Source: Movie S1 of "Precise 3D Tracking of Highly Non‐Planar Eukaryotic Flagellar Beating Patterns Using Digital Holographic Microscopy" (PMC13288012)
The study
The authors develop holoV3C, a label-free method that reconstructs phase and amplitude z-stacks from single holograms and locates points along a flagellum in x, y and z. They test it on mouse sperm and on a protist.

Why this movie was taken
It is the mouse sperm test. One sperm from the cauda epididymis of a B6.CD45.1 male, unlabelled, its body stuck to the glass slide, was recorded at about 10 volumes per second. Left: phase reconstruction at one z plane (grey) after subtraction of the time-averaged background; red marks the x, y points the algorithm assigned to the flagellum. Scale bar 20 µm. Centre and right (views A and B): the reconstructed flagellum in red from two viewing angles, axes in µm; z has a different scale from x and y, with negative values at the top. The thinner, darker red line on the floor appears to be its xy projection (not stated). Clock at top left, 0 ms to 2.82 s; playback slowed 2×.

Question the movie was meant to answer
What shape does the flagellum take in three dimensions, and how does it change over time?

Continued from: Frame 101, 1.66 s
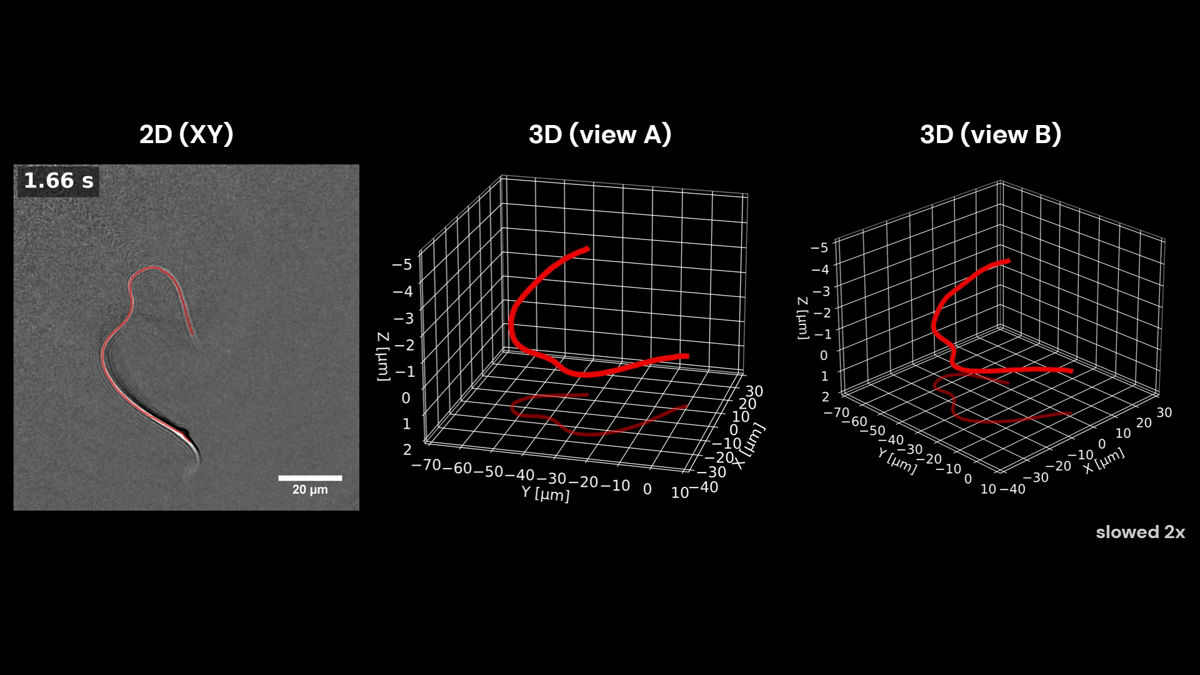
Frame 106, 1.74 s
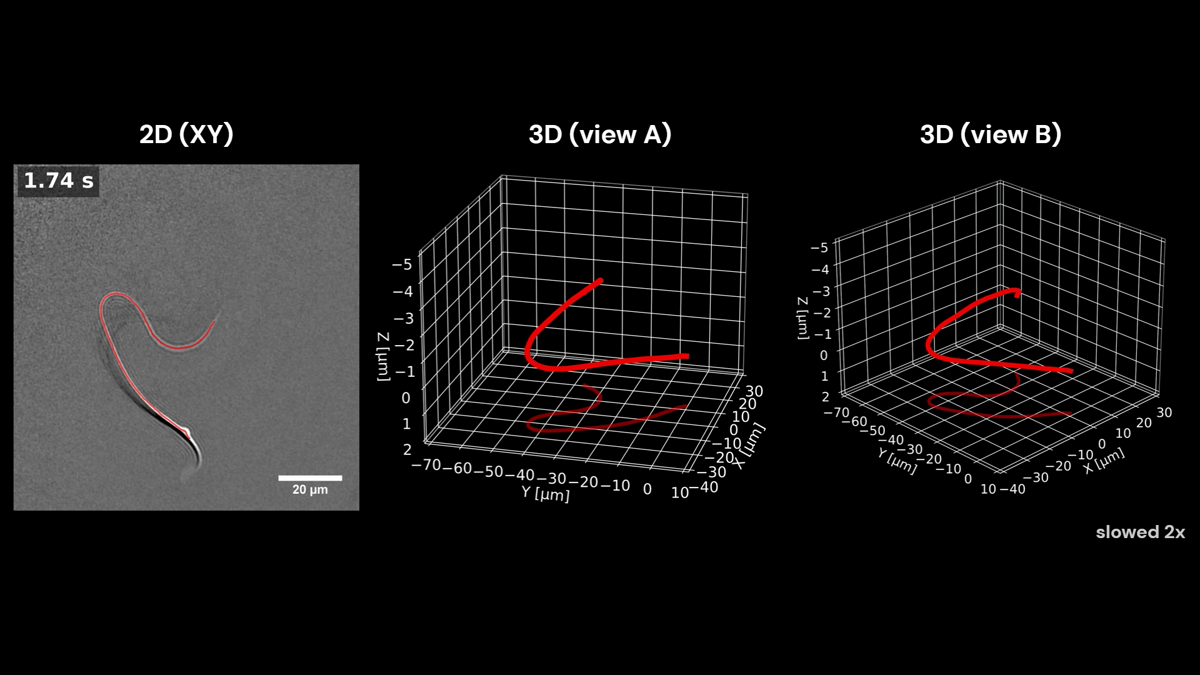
The flagellum has released the bend it was building near the head: the sharpened proximal bend has probably moved about 14 µm tipward and tightened into a hairpin. The reverse bend has moved roughly 27 µm into the distal shaft, and the old arch has run off the tip. The preserved order supports base-to-tip propagation. It also fits my suggestion that sliding builds this bend before it moves off, though the release itself fell between records. The shaft behind it is now long and gently curved with no clear new reverse bend, as before the half-beat at 1.49 s, so dynein activity may be about to switch there.

The distal shaft still leaves the proximal plane, but its peak drops from nearly 4 to about 2.6 µm, near the reverse bend, and the faint tip falls back to roughly 2 µm. Short of that bend the shaft has risen by up to about 1 µm more at the same distances, so the climb now starts about 10 µm nearer the head although the bends moved tipward. The rise is therefore probably not simply carried by the travelling bends; a distal twist or tilt could contribute.

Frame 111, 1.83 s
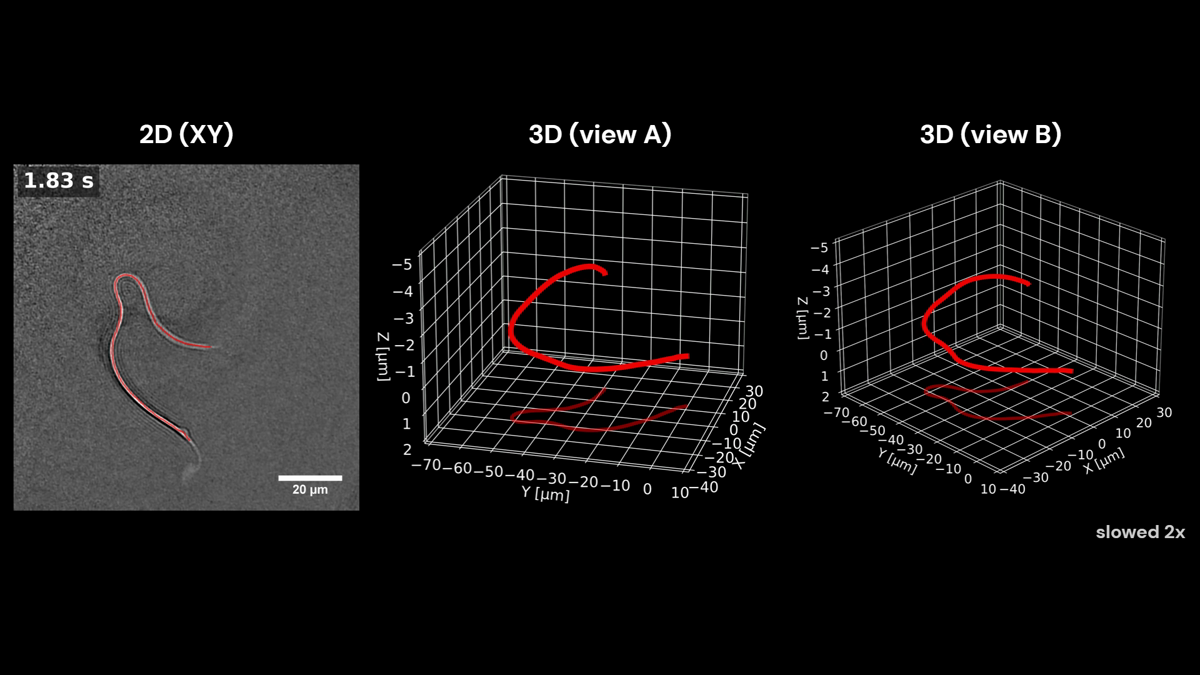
The flagellum has begun the switch expected at 1.74 s: a new reverse bend has appeared in its mid-shaft. It splits the former long, gentle curve into a proximal bend and a tighter hairpin that has moved about 7 µm tipward, while the old reverse bend opens out along the distal arm. Dyneins on the opposing doublets probably took over locally while older bends travelled on. A comparable reverse bend appeared at 1.49 s, at almost the same distance along the shaft, giving a cycle near 0.33 s (3 Hz) if no beats were missed. That would be slow but not unusual: about 3 Hz has been reported for a free-swimming mouse sperm [PMC6023239], and about 7 Hz for tethered ones [PMC8159377].

The distal arm again rises to about 3 µm in z. Little changes up to the hairpin, and the added rise of 0.4-0.9 µm lies beyond it, so a tilt or twist persists there while its amount varies. The tip's rise of up to 1 µm is less certain.

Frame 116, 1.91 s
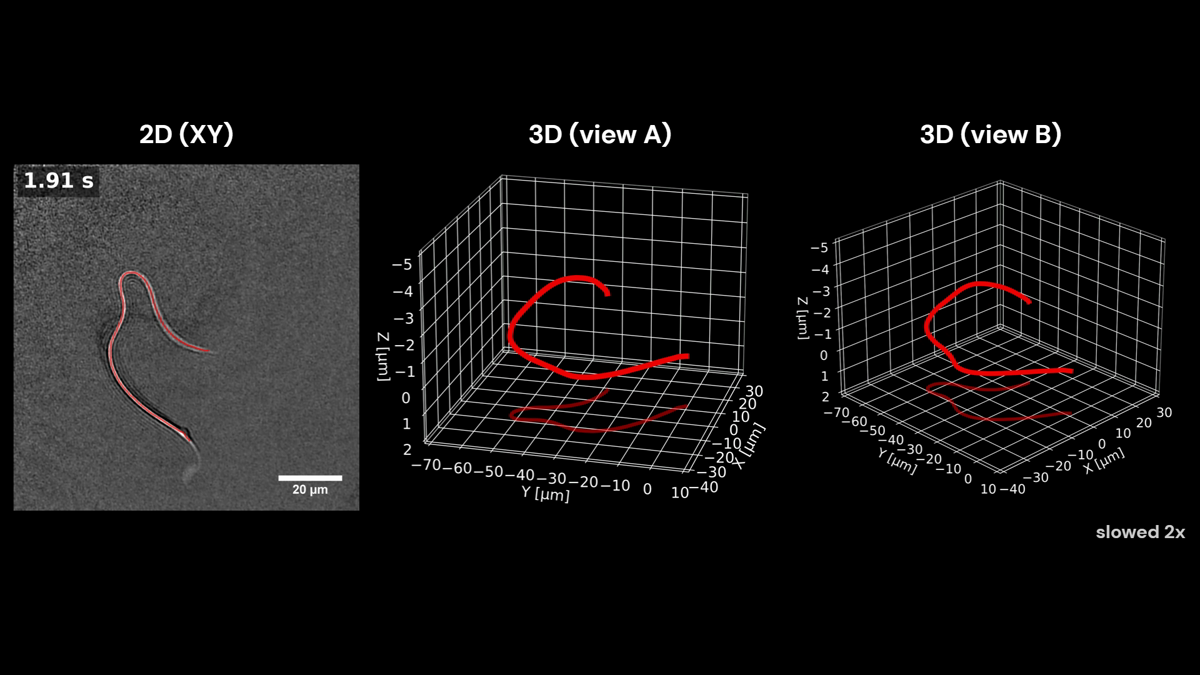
The flagellum held its newly formed bends and hardly moved them. Between 1.83 and 1.91 s the mid-shaft reverse bend and the hairpin shifted by only 1-2 µm and kept nearly the same bend angles, the hairpin opening slightly. Only the proximal bend behind them gained curvature, turning through about 76 instead of 69 degrees. Dyneins probably kept sliding doublets in that proximal region, building curvature before the wave moved on.

A steady 3 Hz beat should advance about a quarter cycle in 83 ms, or some 10 µm, so this small step weakens that estimate. The previous half-beat also went nearly still just after its reverse bend appeared at 1.49 s, so the beat may hesitate at this stage, although uneven recording times would look the same.

The distal arm still peaks about 3 µm from the proximal plane, but the tip has fallen back by roughly 0.7 µm, undoing most of its last rise. Changes elsewhere are mostly 0.3-0.5 µm, so the persistent tilt or twist is better supported than the tip movement.

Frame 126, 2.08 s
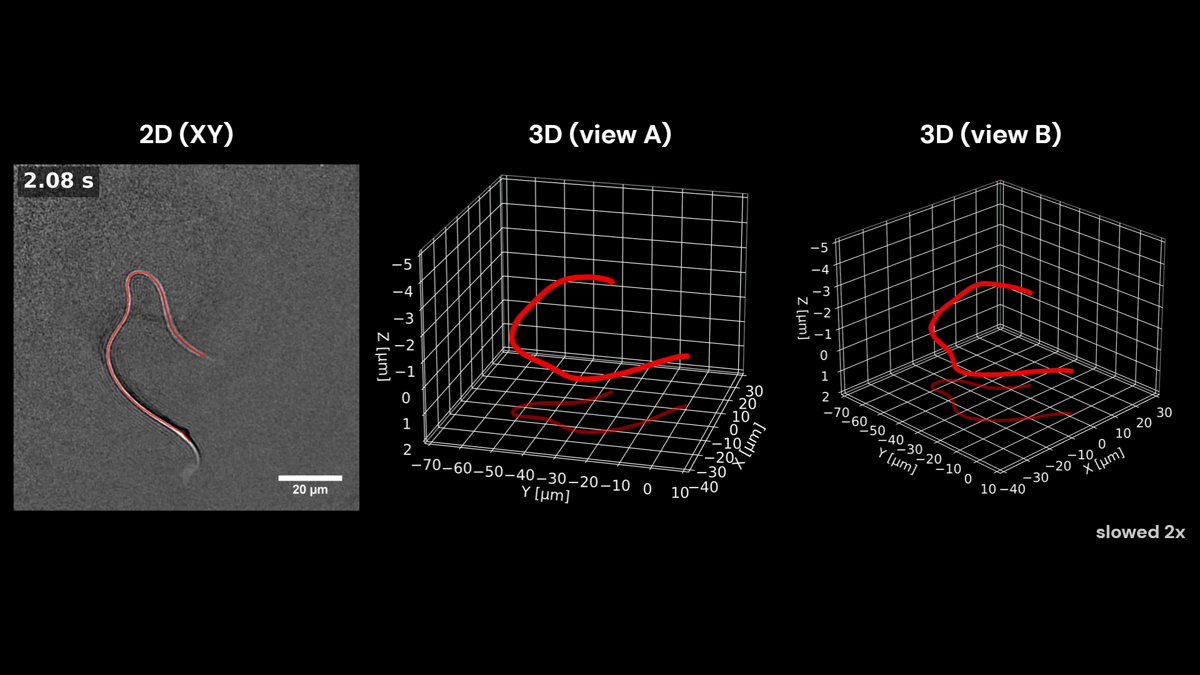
The flagellum has nearly stalled with its bends fully formed. From 1.91 to 2.08 s the mid-shaft reverse bend and the hairpin crept about 2-3 µm tipward, mostly after 1.99 s. The reverse bend and the proximal bend behind it sharpened a little, and the old opposite bend in the distal arm began to run out, leaving a straighter end. Dyneins are probably holding and slowly adding to the existing curvature, because a passive shaft with stiff dense fibres should tend to straighten.

The same bend sequence has now lasted about 0.25 s, so a steady 3 Hz beat no longer fits. A stall followed by release looks likelier, though a beat near the sampling rate could also appear to creep.

The distal arm still peaks about 3 µm from the proximal plane, consistent with a persistent tilt or twist. The tip rose again by about 0.5 µm while the neighbouring arm barely changed, so tracking error there remains likely.

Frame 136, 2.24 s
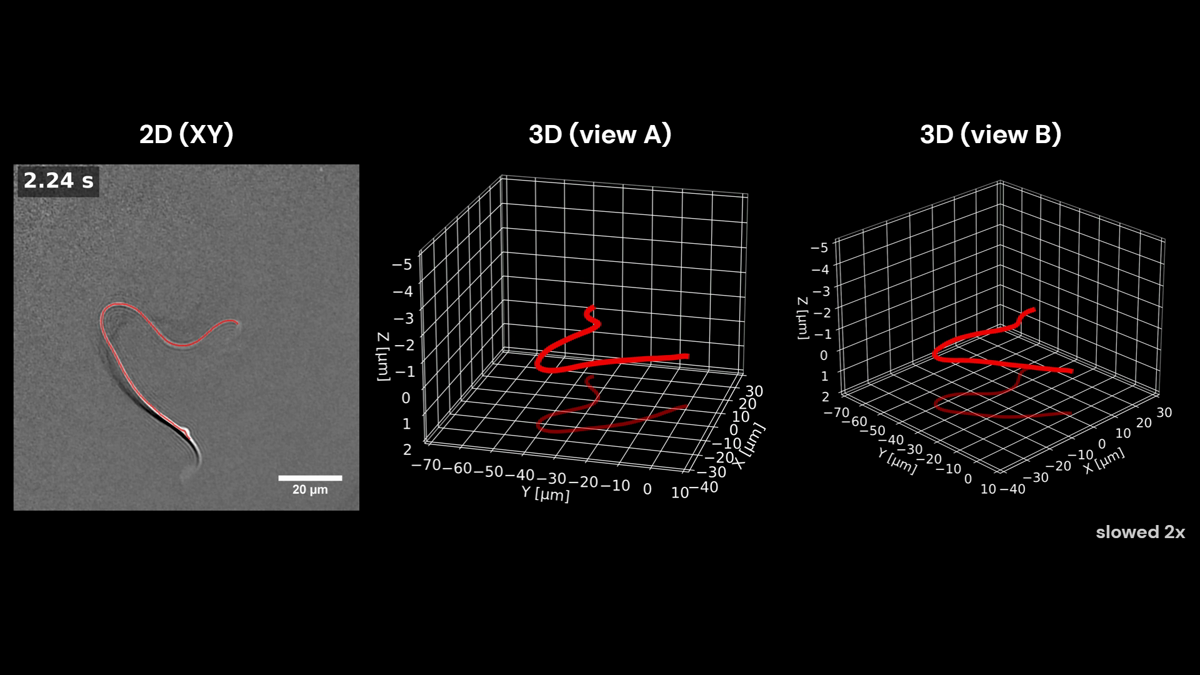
The flagellum has released the bends it was holding. It kept its outline until 2.16 s; by 2.24 s the former proximal bend has probably moved about 11 µm tipward and nearly doubled its turn, while the reverse bend and old hairpin lie roughly 23-29 µm farther out, the latter now the tip hook. The preserved order supports stall followed by release, though the transition was missed and whole beats could be hidden. The shaft behind is again long and gently curved, with no new reverse bend, so opposing dyneins have probably not yet taken over there. The similar stage at 1.74 s was 0.5 s earlier, further weakening a steady 3 Hz beat.

The distal arm has flattened too, from about 2.5 to 1 µm off the proximal plane. This drop within 83 ms shows that the distal tilt or twist is not purely slow; it can change with bend release, as around 498 ms. The tip's earlier 1 µm drop, with little xy change, is probably tracking error.

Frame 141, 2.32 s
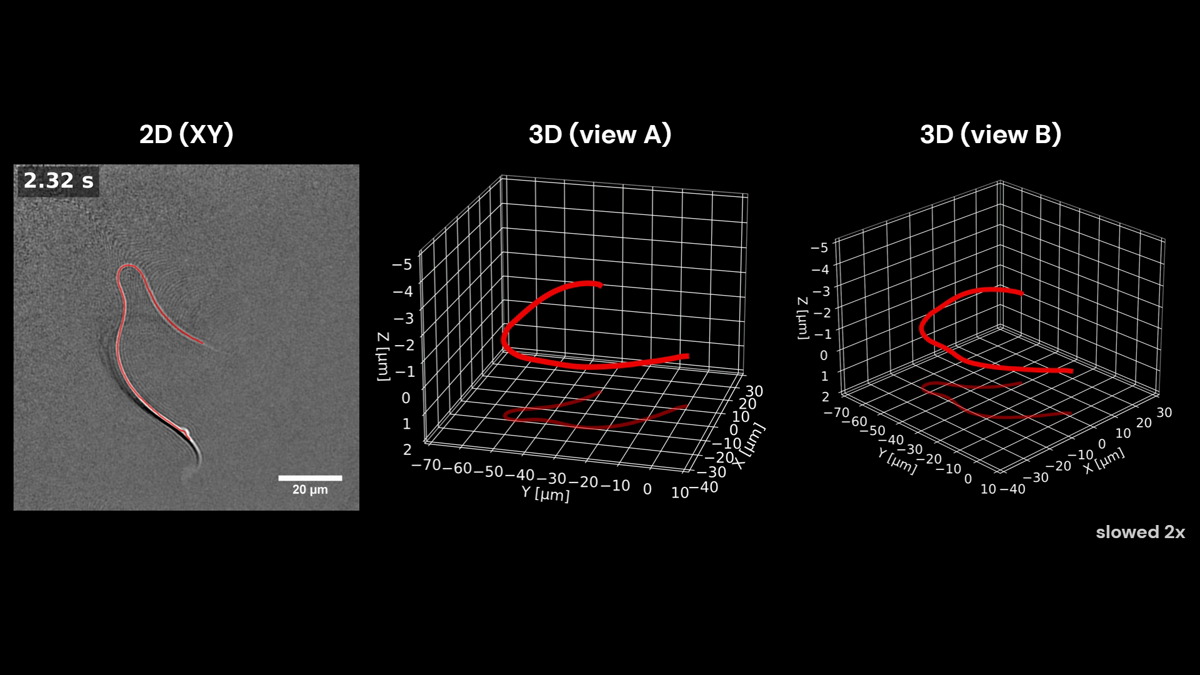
The flagellum has started a new reverse bend in its mid-shaft, the switch still missing at 2.24 s. The former broad bend has probably moved about 14 µm tipward and tightened into a hairpin, the old reverse bend has spread into a shallow curve along the distal arm, and the tip hook has run off. Behind the hairpin, the long curve is now split by the reverse bend, leaving a gentler proximal bend. Dynein activity has probably passed to the opposing doublets in this stretch while older bends travelled on.

Similar reverse bends appeared at 1.49 and 1.83 s, so the intervals are about 0.34 and 0.49 s. If no beats were missed, the rhythm is irregular, as stall and release would predict.

The distal arm climbs again, from about 1 to 2.5 µm off the proximal plane, mostly beyond the hairpin. Its whole length takes part, so endpoint error is unlikely. Twist or out-of-plane bending probably returns with this stage, though the amount varies.

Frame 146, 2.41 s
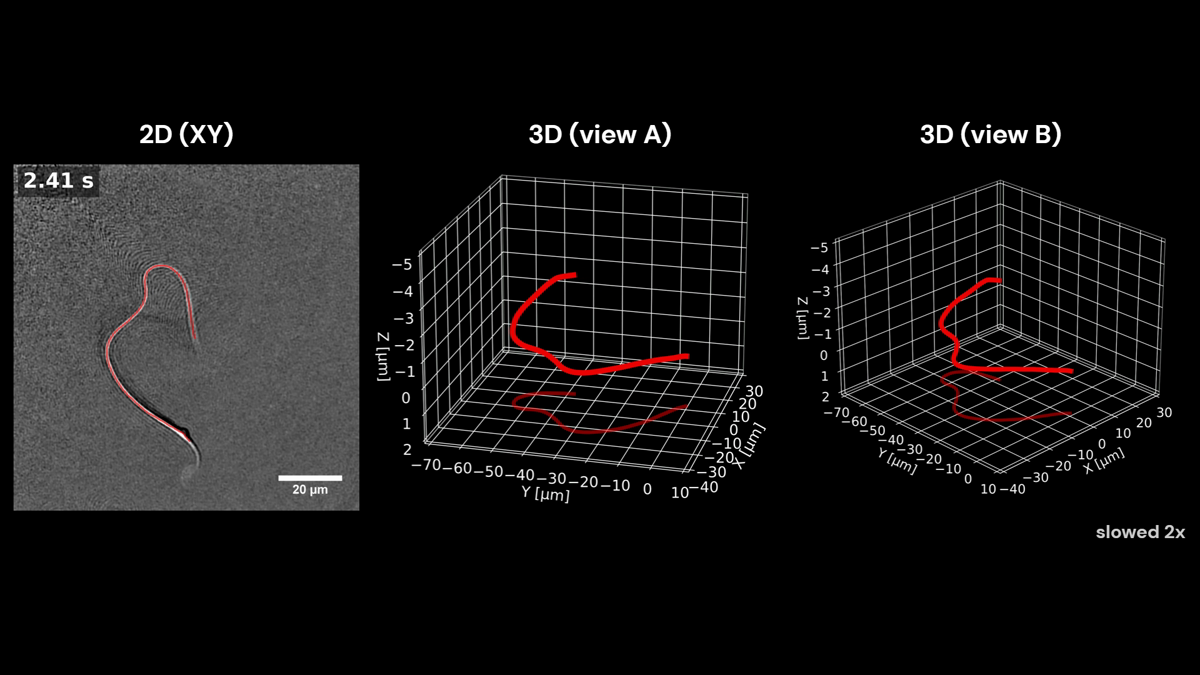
The flagellum has carried its new bends toward the tip without the pause that followed the two previous switches. The mid-shaft reverse bend moved about 7 µm outward and the hairpin about 10 µm. The proximal bend stayed within a few micrometres of its former place but its turn grew from roughly 65 to 100 degrees, so dyneins there are probably still adding curvature before it moves off. The hairpin has opened into an arch, and the old opposite bend has mostly run out, leaving a nearly straight distal arm.

The same combination appeared at 1.66 s, but there the bends had first stood almost still for one record. The hesitation I suggested after each new reverse bend is therefore not obligatory, although uneven recording times could still hide or create it.

The distal shaft still climbs beyond the hairpin, now to about 3 µm off the proximal plane. The extra 0.5 µm or so at the tip is within the likely tracking error, so this advance shows no clear further change in distal twist or tilt.

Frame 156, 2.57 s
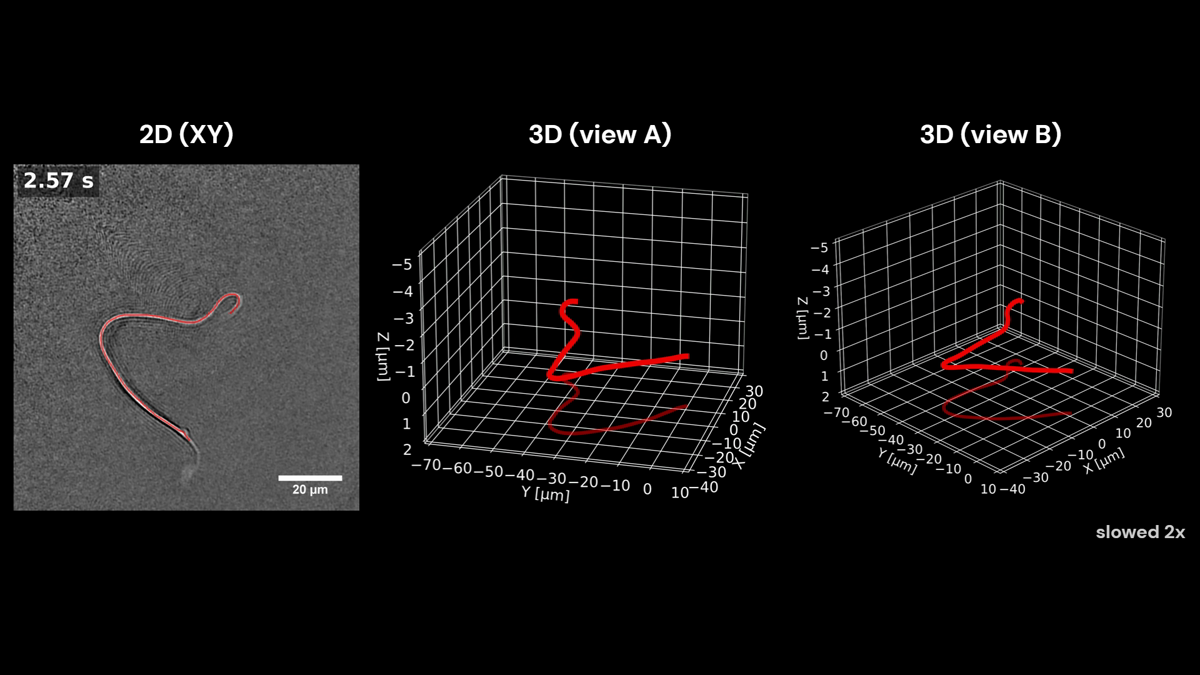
The flagellum has moved its distal bends on again, after holding everything nearly still until 2.49 s. By 2.57 s the reverse bend and arch lie roughly 17-22 µm farther out, the arch now a small tip hook. The sharpest part of the proximal bend moved only about 4 µm, but the bend spread tipward and its turn grew from about 105 to 155 degrees, so sliding there probably went mainly into curvature. The shaft behind is long and gently curved with no new reverse bend, so opposing dyneins have probably not yet taken over there.

A similar shape followed release at 2.24 s, 0.33 s earlier, whereas the previous interval between releases was 0.5 s, so the rhythm still looks irregular if no beats were missed. A pause did occur this time, but later than after the last two switches. Stalling therefore has no fixed stage in the beat, which keeps uneven recording times plausible.

The distal arm has flattened from about 3 to 1 µm off the proximal plane, and even its non-tip part lies closer at comparable distances along the shaft. This repeats the 2.24 s drop and supports distal twist or out-of-plane bending relaxing with release, although at 1.74 s it fell much less.

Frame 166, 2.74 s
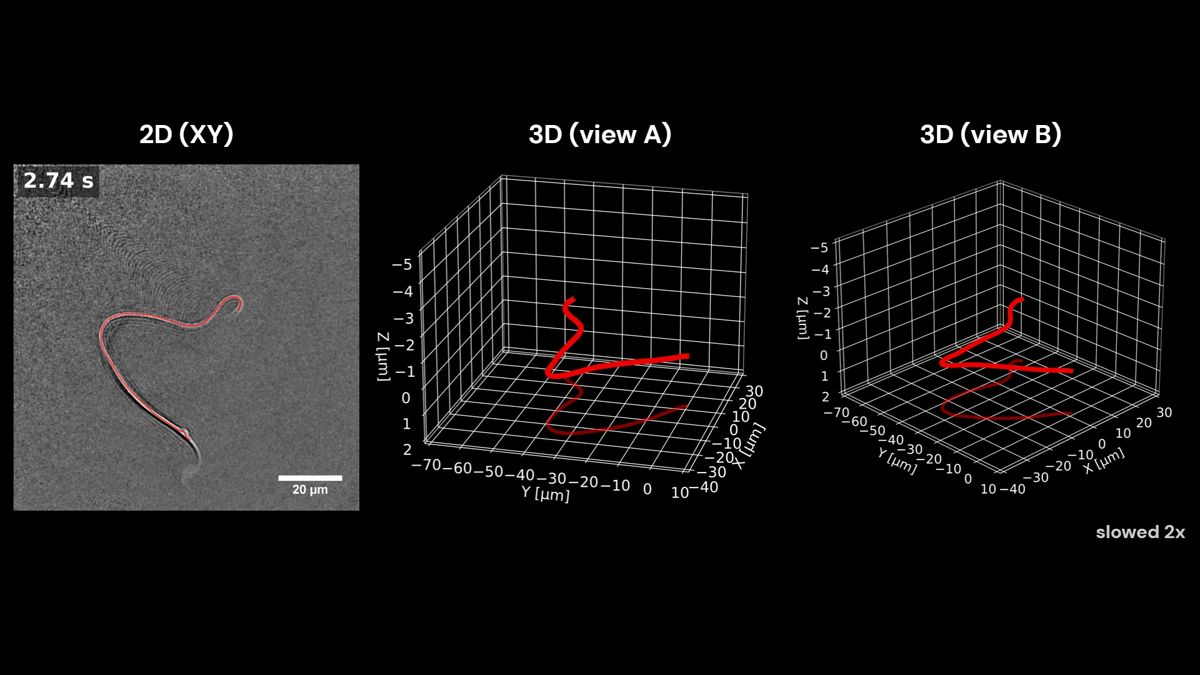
The flagellum has paused with its bends formed. From 2.57 to 2.74 s the broad bend stayed almost in place, while the reverse bend behind the tip deepened slightly and moved only about 1 µm outward. The hook's free arm shortened by roughly 1-2 µm, partly because the trace stopped short of the faint tip. This small, same-direction creep suggests that dyneins were still adding a little curvature rather than letting the shaft relax, although a beat nearly in step with the sampling would look similar.

No new reverse bend appeared behind the broad bend, so opposing dyneins have probably not taken over there. After the similar releases at 1.74 and 2.24 s, that switch came within one record; now two have passed. The delay before switching therefore varies, and two small steps in a row do not fit simple alternately spaced recordings.

The distal arm keeps its low z profile. The tip dipped about 0.4 µm at 2.66 s and recovered with little xy change, probably tracking error.

